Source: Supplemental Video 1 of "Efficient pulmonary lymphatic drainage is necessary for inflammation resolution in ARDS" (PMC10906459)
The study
The authors induce sepsis in mice with LPS or by cecal ligation and puncture, follow injected fluorescent tracers to measure lymphatic drainage in skin and lung, and test what VEGFR-3 signalling and the chemokine CCL21 do in it.

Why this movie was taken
It is the control for a comparison with mice given LPS (10 mg/kg, 24 h), filmed in a separate movie. The anaesthetised mouse lies on a 37°C surface. FITC-labelled 70 kDa dextran (5 µL, 5 mg/mL) is injected under the skin of the footpad, and the skin of the iliac fossa is imaged live immediately afterwards by multiphoton microscopy (25× objective, 900 nm excitation). Green is the 495–540 nm channel, which detects the dextran; no other marker is described. Single panel; a printed arrow marks "lymphatic flow". The strain is not stated for this movie (wild-type mice in the study are male C57BL/6J). 141 frames; frame interval and scale are not given.

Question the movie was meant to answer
How does the tracer signal in the superficial lymphatic vessel behave over time in a mouse without sepsis?

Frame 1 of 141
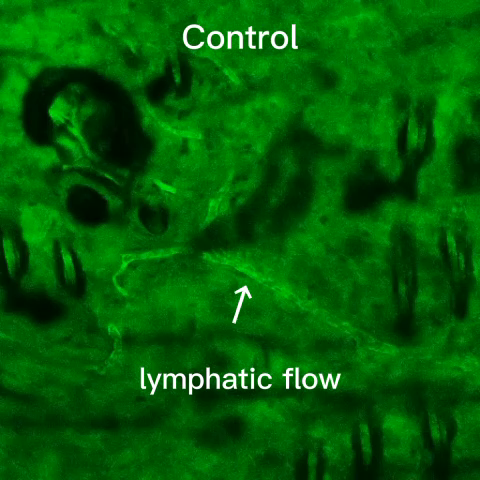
The system is the superficial lymphatic drainage of mouse skin. Blood capillaries continually leak fluid and protein into the dermis; blind-ended initial lymphatics take these up through flap-like junctions between endothelial cells and pass them to collecting vessels, where muscle contraction and one-way valves drive lymph toward the nodes. Dextran of 70 kDa, close to albumin in mass, is too large to re-enter blood capillaries readily, so dextran placed in the footpad should leave mainly by lymph. The experiment asks how that tracer arrives at, passes through or clears from a vessel in the iliac fossa when sepsis is absent, giving the baseline for the LPS mice.

At this first frame, the arrowed vessel runs as a thin, branching line only modestly brighter than the dermis. Its edges outshine its interior in places, so the lumen does not look filled with concentrated dextran; the vessel may hold a little early tracer, or its wall may be autofluorescent. The dermal signal is probably mostly autofluorescence too, since the injection was remote. Paired dark bands with bright cores are probably hairs or follicles, and the large dark ring may be another skin appendage; neither need contain tracer. One frame cannot show flow or its direction.

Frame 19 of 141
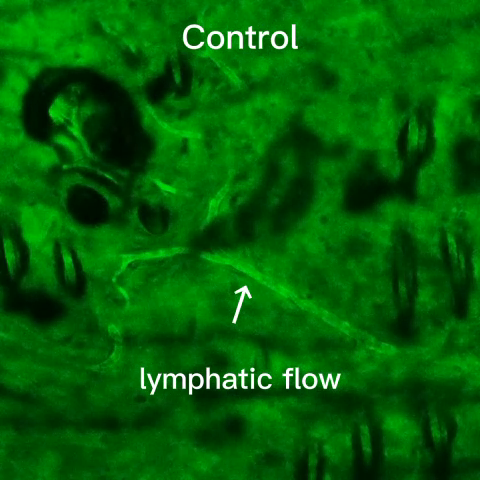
The lymphatic's contents are moving. In the limb that joins the side branch to the arrowed segment, signal brightens over frames 5–7, drops sharply along most of the limb at frames 8–9 while the limb looks thinner, then refills within a few frames. At frame 8 the arrowed segment is still slightly brighter than usual; by frame 9 its near part dims too. The order suggests a packet of brighter lymph followed by a poorer one, passing from the side branch toward the arrowed segment. A brief squeeze of the wall could also empty the limb. Tissue beside the vessel does not change with it, so a movement of the whole skin is unlikely.

Over the same interval the arrowed segment gains signal along its length, and its excess over the dermis grows by about a fifth, becoming a smoother, more continuous band. That fits dextran-rich lymph beginning to fill the lumen, although a slight change of depth could contribute. The dermis brightens by about 4%, widely and not as a halo around the vessel, so local leakage is not indicated.

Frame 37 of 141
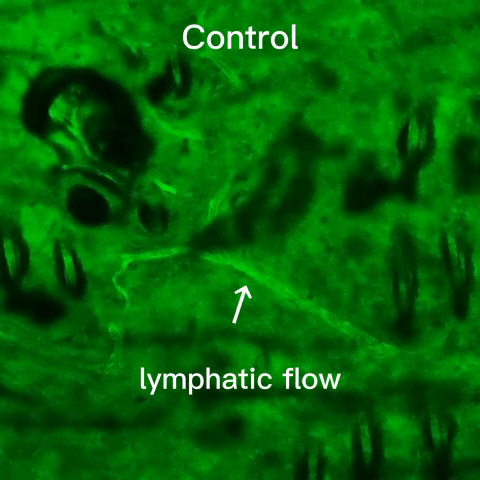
The arrowed lymphatic stops gaining relative to its surroundings: its signal settles slightly above its earlier level, and the far end stays as bright as before. If dextran is present, lymph may now be bringing it in about as fast as it carries it away.

The clearest event is at the streaky end below the curled side branch. Its lower part flashes brightly at frame 34 for a single frame, then dims over frames 35–37 while its upper tip stays bright. No neighbouring tissue flashes with it. A packet of dextran-rich lymph, or a labelled cell, crossing that short stretch could do this; a fragment of vessel swinging briefly into the optical section is also possible. The flash is not seen to travel onward, so it gives no direction.

The arrowed segment does not narrow and re-widen. The whole dermis gains another 4% or so, well away from the vessel as well as beside it. Tracer diffusing in the tissue, a slow depth change or a changing baseline would all fit; leakage from this vessel would be strongest at its edge, and that is not seen.

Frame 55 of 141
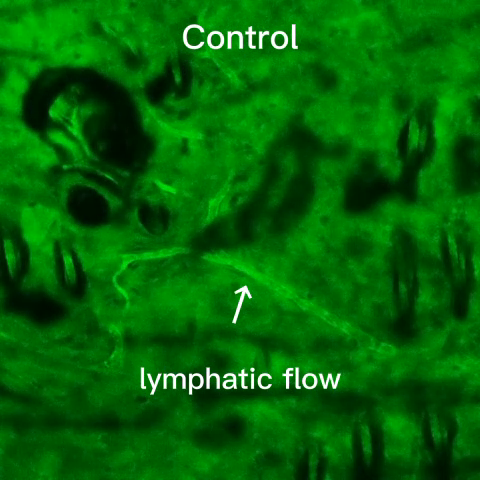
The side branch dims and then refills. Signal drops in its descending limb at frames 38–40, and at frame 39 also in the limb leading to the arrowed segment and in that segment's near part. From about frame 41 the descending limb becomes a brighter, continuous line and stays so. The drop reaches the descending limb first, as at frames 8–9 the limb dimmed before the arrowed segment, so a poorly labelled packet may be passing in the same direction; this one is weaker and the order rests on a single frame. Refilling with dextran-rich lymph would explain the brighter branch, although a small lasting change in depth could keep it in better view.

The streaky end below the branch is also brighter in the middle of the interval, then fades by frame 55. The arrowed segment loses a little of its excess over the dermis, mostly toward its far end, because the dermis keeps rising while the segment hardly does. That thinner-looking far end is not evidence of contraction, as it does not narrow and re-widen. The dermis gains about 3% across the field, without a halo.

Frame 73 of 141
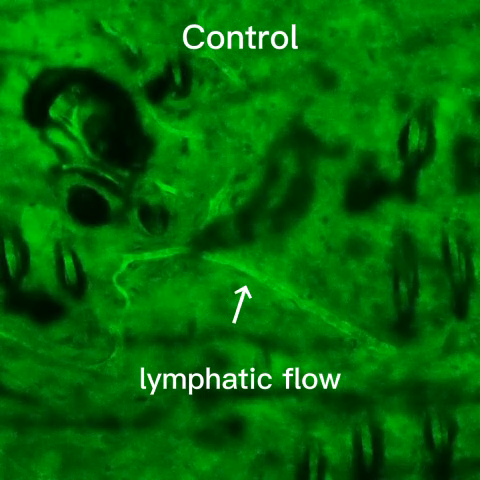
The side branch holds its refilled state: its descending limb stays bright and continuous throughout. The arrowed segment keeps about the same excess over the dermis, including at its far end. If labelled lymph is flowing here, it is now arriving evenly enough to leave little trace.

The streaky end below the branch is the exception. It is patchy and dim around frames 55–57, brightens in its lower part at about frames 65–66, and fades again at once. By frame 73 it is weak, and a fine line around the round structure beside it becomes easier to see. A short-lived packet or labelled cell in that stretch would fit the flash, but small depth changes could produce the fading. The fine line could be a vessel continuation, a nerve or a matrix fibre; no marker distinguishes them.

No front travels through the arrowed segment and its wall does not narrow and re-widen. The dermis rises by a further 3–4% across the whole field, so the tissue is not static, but the rise is not centred on the vessel.

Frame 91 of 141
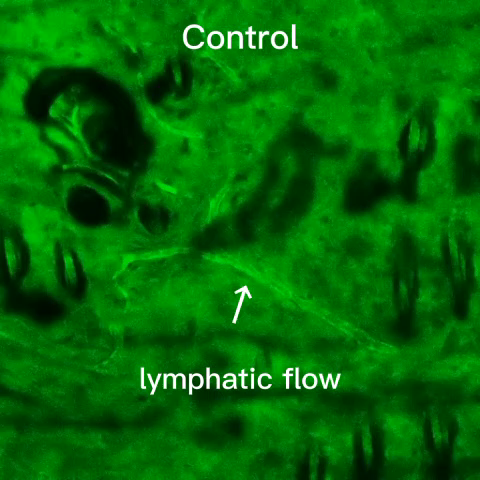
The side branch loses part of its signal in one step. Its descending limb, bright since about frame 41, becomes fainter and thinner around frame 78 and stays that way, with small reversals, while the limb leading to the arrowed segment remains filled. Less dextran in the lymph of that branch, a narrower lumen or a slight shift in depth could each explain it. The branch does not alternate between two states; the grainier, more broken look at frame 91 is partly a refresh of the video encoding.

The arrowed segment keeps about the same signal, but its excess over the dermis shrinks because the tissue around it is still brightening, now by about 2%. Its fainter appearance is therefore a loss of contrast more than a loss of tracer. No ordered gap or pulse runs along the segment here, in contrast to frames 7–9, and it does not narrow and re-widen. Smooth flow of evenly labelled lymph would look like this. The brightening is broad, with no halo at the vessel.

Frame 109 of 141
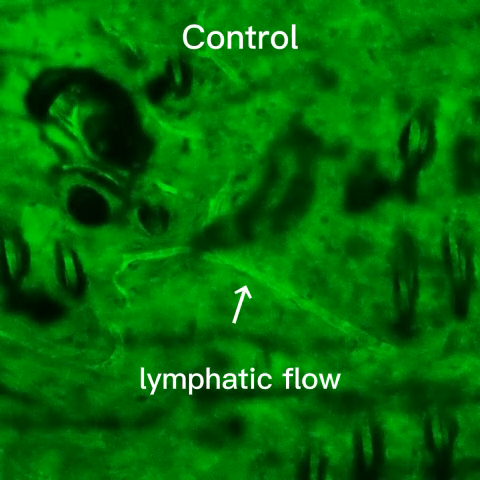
A gap in the signal runs through the lymphatic, the clearest evidence of transport so far. At frame 92 the start of the limb joining the side branch to the arrowed segment goes dim, while the junction just beyond it is still brighter than usual. At frame 93 the near part of the arrowed segment has dimmed too; by frames 94–95 the limb is recovering and a weaker dip reaches farther along the segment; by frame 97 the vessel has refilled. The order is from the side branch toward the far end of the arrowed segment, as at frames 7–9.

A packet of poorly labelled lymph, or unlabelled cells, displaced by brighter lymph behind it would do this. A travelling squeeze of the wall is the alternative: the limb looks thinner at frames 92–93, but its edge cannot be separated well enough from loss of contents. The dermis on either side does not dip, so skin moving through focus does not readily explain a change that travels along the vessel.

Afterward the side branch is continuous again and the arrowed segment regains its smoother band. The broad rise in dermal signal continues, by 2–3%, without a halo beside the vessel.

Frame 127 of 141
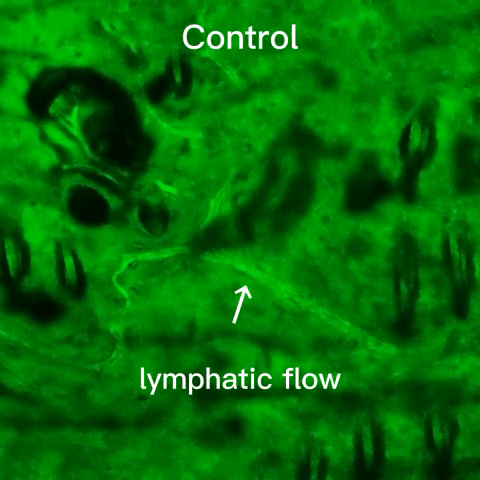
The lymphatic's side branch empties partly and refills. Its descending limb dims around frames 110–113, most strongly next to the connecting limb at frame 112, then recovers and is a bright, continuous line by about frame 122. Unlike the gap at frames 92–95, this dip does not appear in the arrowed segment afterward, so it may be a local loss of filling or a small depth change.

The arrowed segment holds its signal. Its far end brightens abruptly at frame 127, alone among the structures around it. A packet of dextran-rich lymph or a labelled cell passing that stretch could do this, but nothing is seen approaching it along the segment, so the direction is not shown.

Beside the arrow, the segment's upper border becomes slightly broader and more diffuse. Escaping dextran could blur it, but the haze contains fine striations, so wall or matrix fibres are more likely. No repeated narrowing and re-widening is visible in the arrowed segment, and pumping remains undemonstrated. The dermis brightens by only about 1%, less than in earlier intervals.

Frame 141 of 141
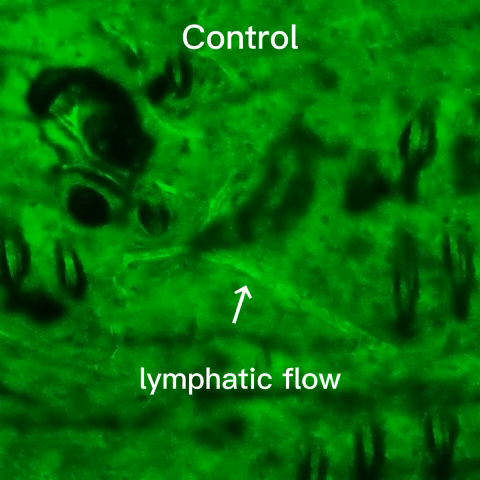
The side branch loses its filling in steps. The streaky end below it flashes at frame 134 and is dark at frame 135; at frame 136 the descending limb above it breaks up, while the limb joining it to the arrowed segment stays filled. The descending limb returns only as faint fragments. A last packet of labelled lymph leaving this stretch, followed by poorly labelled lymph, would explain the order, and dimming does move from the lower end toward the branch. It does not continue visibly into the connecting limb, so onward transport of this packet is not shown, and a local change in depth remains possible. Two other brief flashes, at frames 131–132 and 133, occur in tissue below the branch and may belong to other small vessels.

The far end of the arrowed segment dims at frames 128–129, right after its flash, then recovers. The dermis beside the vessel gains no halo.

Over the whole movie, contents move intermittently in this control vessel: twice, around frames 7–9 and 92–95, a gap passes from the side branch toward the arrowed segment. Whether pressure, wall contraction or both drive it cannot be told, and there is no lasting emptying of the arrowed segment.

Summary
Skin lymphatics return leaked fluid and protein from the tissue toward the lymph nodes. Dextran of 70 kDa is too large to re-enter blood capillaries readily, so it should follow this route from the footpad. Over roughly the first 20 frames the arrowed vessel gains signal along its length and its excess over the dermis grows by about a fifth; it then stays filled. Brief changes confined to the vessel show that its contents move. Around frames 7–9 and again at 92–95, a dim gap appears in the limb from the side branch and then in the arrowed segment, and the vessel refills within a few frames. Short flashes occur near the side branch at frames 34, 66 and 134 and at the far end at 127. The side branch refills at about frame 41, weakens at 78 and breaks up at 136. The dermis brightens by about 20% across the whole field, so the vessel's contrast falls late although its signal does not. A skin appendage also changes shape slowly, so some drift is present. The frame interval and scale are unknown, so no speed can be given.

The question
The movie answers this partly. In this control mouse the arrowed vessel keeps its tracer signal after an early gain, with brief local interruptions and no lasting emptying. Signal fluctuates two to three times more in the vessel than in similarly bright fibres and glands, which supports moving contents and argues against skin movement as the main cause of the fast changes. The order of the two clearest events points from the side branch toward the far end of the arrowed segment; two events are few, and the rest of the movie adds little directional evidence. A packet of poorly labelled lymph and a travelling squeeze of the wall remain alternatives; rhythmic pumping is not shown. The vessel's identity as a lymphatic rests on the authors' label. In the companion LPS movie, the arrowed vessels also fluctuate, so fluctuation alone does not separate the two states; one movie of each cannot establish an effect of LPS.

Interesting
1. The dermis brightens by about 20%, fastest in the first half, while the darkest hair structure stays dark and the rise is not centred on the vessel. In the LPS movie the mean signal rises by only about 1%. Tracer spreading through the tissue, a slow depth change or an instrument baseline could explain it. The rise is clear, its cause is not; filming before injection, with a fixed depth reference, would test it.

2. Several fine lines near the large dark ring, and an oblique one beside the dark band, fluctuate quickly as the arrowed vessel does, whereas equally bright fibres do not. They are probably small vessels with moving contents. Whether they are lymphatic or blood vessels is unknown; LYVE-1 or Prox1 labelling and an intravenous dextran of another colour would tell.

3. The dark ring's lower limb recedes steadily from frame 1 to 141, while the bright lobe beside it extends into its place. Slow drift in depth is most likely, with swelling or relaxation of the skin as alternatives. Repeated depth stacks would test this.

